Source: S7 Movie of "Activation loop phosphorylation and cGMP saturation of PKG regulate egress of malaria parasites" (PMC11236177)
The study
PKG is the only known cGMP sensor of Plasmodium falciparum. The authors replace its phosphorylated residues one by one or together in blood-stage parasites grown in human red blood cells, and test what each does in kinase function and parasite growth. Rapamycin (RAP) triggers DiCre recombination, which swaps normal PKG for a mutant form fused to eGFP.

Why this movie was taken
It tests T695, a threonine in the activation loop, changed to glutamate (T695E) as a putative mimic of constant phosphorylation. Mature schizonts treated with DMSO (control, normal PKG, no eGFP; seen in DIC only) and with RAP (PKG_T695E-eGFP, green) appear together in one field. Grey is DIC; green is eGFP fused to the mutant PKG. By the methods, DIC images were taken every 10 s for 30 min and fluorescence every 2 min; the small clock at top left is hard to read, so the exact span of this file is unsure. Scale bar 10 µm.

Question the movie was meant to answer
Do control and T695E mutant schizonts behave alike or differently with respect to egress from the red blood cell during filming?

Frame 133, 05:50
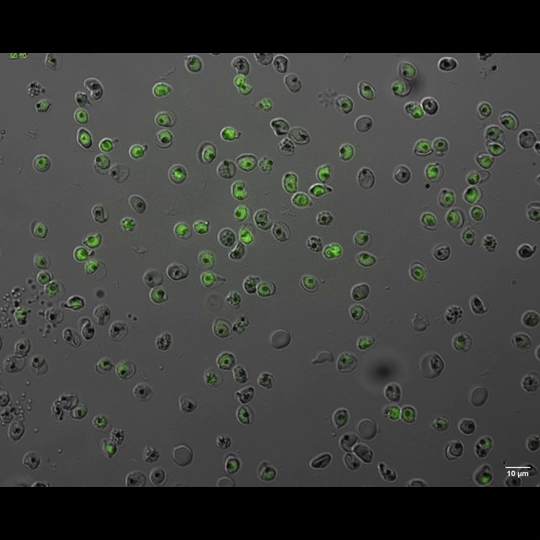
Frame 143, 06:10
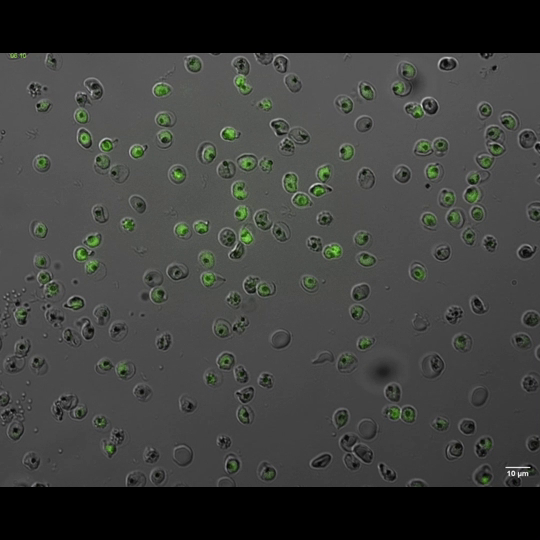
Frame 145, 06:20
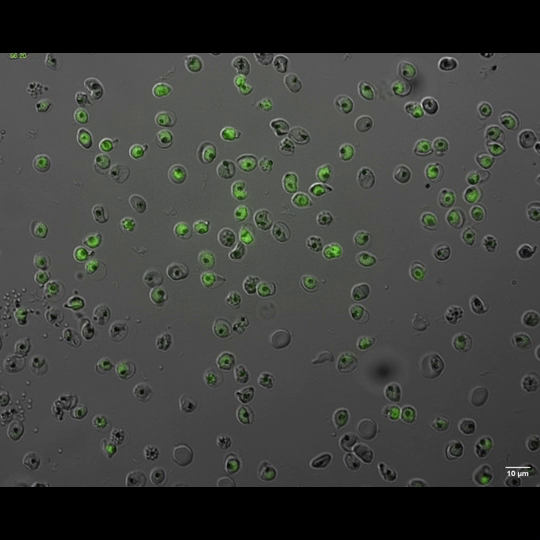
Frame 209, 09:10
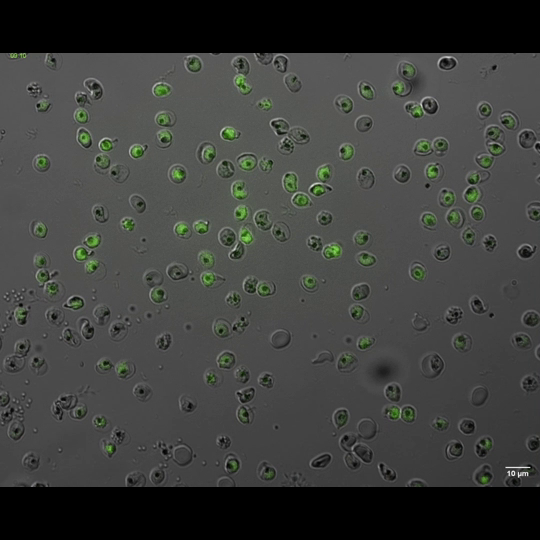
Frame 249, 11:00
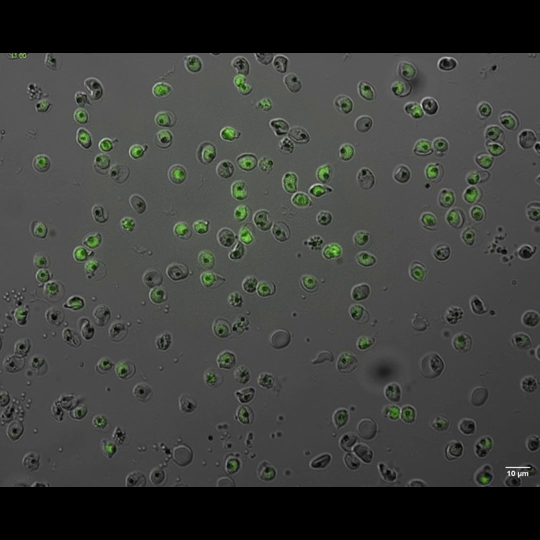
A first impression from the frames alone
One PKG_T695E parasite rounds and becomes granular in the same period as controls that later burst, then stalls. This packet starts irregular and compact. By about frames 204 to 250 it is rounder and speckled, with hemozoin at its edge, and its eGFP looks paler than at the start. The change falls in the same window as the rounding of two unlabelled schizonts that ruptured 8 to 10 min later, yet this one releases nothing in the following 11 min or more. If the rounding is the same step, T695E PKG may support an early stage and fail before membrane rupture, a partial defect rather than complete loss. Degeneration, turning, or a spread-out packet diluting its eGFP are alternatives, and it is one cell.

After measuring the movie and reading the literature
One mutant malaria packet smooths but never bursts
One small, weakly green mutant parasite packet fills out over a few minutes and never bursts, but a single unmarked packet cannot show whether it entered the exit programme, and such rounding has already been reported when this kinase is blocked, so it is not evidence of a partial defect.

In this movie normal malaria schizonts burst and scatter daughter parasites while schizonts carrying PKG T695E stay whole. The first reader picked one small green packet that became rounder and suggested that it began the exit programme and stalled.

What could not be tested comes first: there is no vacuole marker, death dye or inhibitor arm, and it is one packet. One test also went against my own first argument. I had read its fading DIC detail as degeneration, but 2 of 7 bursting cells fade as much.

What is seen: with its neighbour masked out, area rises 19% and the outline becomes less indented (solidity 0.89 to 0.93), although some late frames are noisy. It releases nothing by the end. The change starts near frames 50-70 and is mostly over by 145-205, earlier than stated. eGFP is not lost: the total rises 22%, near the field's own 18%, and the mean is flat. It was the only such change among the 30 most changed of 83 green-masked objects, at least one of which is not a clear mutant. I found no clear repeat in three mutant movies, where only the 20 most changed objects each were viewed. In the wild-type PKG-eGFP movie, 4 green schizonts burst, 2 of them after becoming rounder, so the tag itself does not prevent this.

The packet resembles bursting cells in one respect: its internal pattern changes as much as in all 7 measured. It differs in others: it starts small and indented, has no visible red-cell rim, and enlarges, whereas true vacuole rounding is described as occurring without swelling (PMC11731718).

Even true rounding would not show residual PKG activity. PMC11731718 reports that 59.6% of schizonts treated with a PKG inhibitor round and arrest, against 42.3% of controls. The order is disputed: PMC13183284 describes a model with rounding after PKG. The source paper does not mention rounding. Its Fig 4 shows no SERA5 release and almost no AMA1 relocation in T695E, against an advanced stall; Fig 5 suggests a milder phosphosite loss than in the knockout, which leaves partial function open in general.

Inferred odds: damaged or exposed packet smoothing 45%, turning or settling 25%, PKG-independent rounding 22%, partial PKG function 6%, imaging effect 2%. The shape change is shown for one packet; its cause is untested.

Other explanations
1. True vacuole rounding that does not need PKG, then the known PKG block, about 22%. FOR: 59.6% of Compound 2-treated schizonts rounded and arrested, controls 42.3% (PMC11731718); DIC change as large as in 7 of 7 bursting cells. AGAINST: enlargement, no visible red cell, and only 1 of up to 83 green-masked objects did it.

2. Turning or settling of a lumpy packet, about 25%. FOR: small free-lying object; another mutant (178,175) appears to turn. AGAINST: pigment keeps its place at the upper-right edge.

3. Partial T695E activity drives rounding, then fails, about 6%. FOR: T695E kinase is active in vitro; Fig 5 suggests fewer reduced phosphosites in T695E than in the PKG knockout plot, from another study (by eye); one published model puts rounding after PKG signalling (PMC13183284). AGAINST: n = 1; no SERA5 release and almost no AMA1 relocation in T695E; rounding reported with PKG inhibited.

4. Drift, focus, bleaching or display, about 2%: drift at most 0.7 px, median contrast of 85 objects 0.99.

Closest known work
PMC11731718 (opened in passages), nearest: schizonts round and arrest with PKG inhibited (59.6% with Compound 2; 42.3% of controls). Same: rounding without egress when PKG cannot act. Differs: intact infected cells, vacuole marker, inhibitor rather than T695E; rounding without swelling. What is left as new: only that one T695E packet changed shape, stage unknown.

PMC13183284 (opened in passages): rounding about 8 min before egress, rupture about 54 s later, egress about 446 s after that; irregular vacuoles at the start after Compound 1 washout, and a cited model with rounding after PKG. It disagrees with the account above on order.

PMC6368063 (Glushakova 2018): could not be opened; known through citation.

PMC3649973 (abstract only): PKG needed for SUB1 and microneme discharge and egress.

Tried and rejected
Contrast loss as a sign of degeneration: rejected, 2 of 7 bursting cells lose as much. My earlier statements that controls keep contrast until rupture and that the timing match is expected by chance: withdrawn, the first refuted and the second untested. Alternative packet (266,105): outline and area unchanged. Bright mutant (332,250): no change; its neighbours burst. eGFP loss: absent. First area segmentation merged the neighbour; replaced. Rounding as a required marker: ctl315, G489 and F (3 of 6 segmented bursting cells) burst without clear rise in circularity, though their internal pattern changed. Area change alone: ctl299 shrinks slightly before debris merges with its mask, J is flat within noise, M's mask fails. Green patches without cells in S2: frozen overlay.

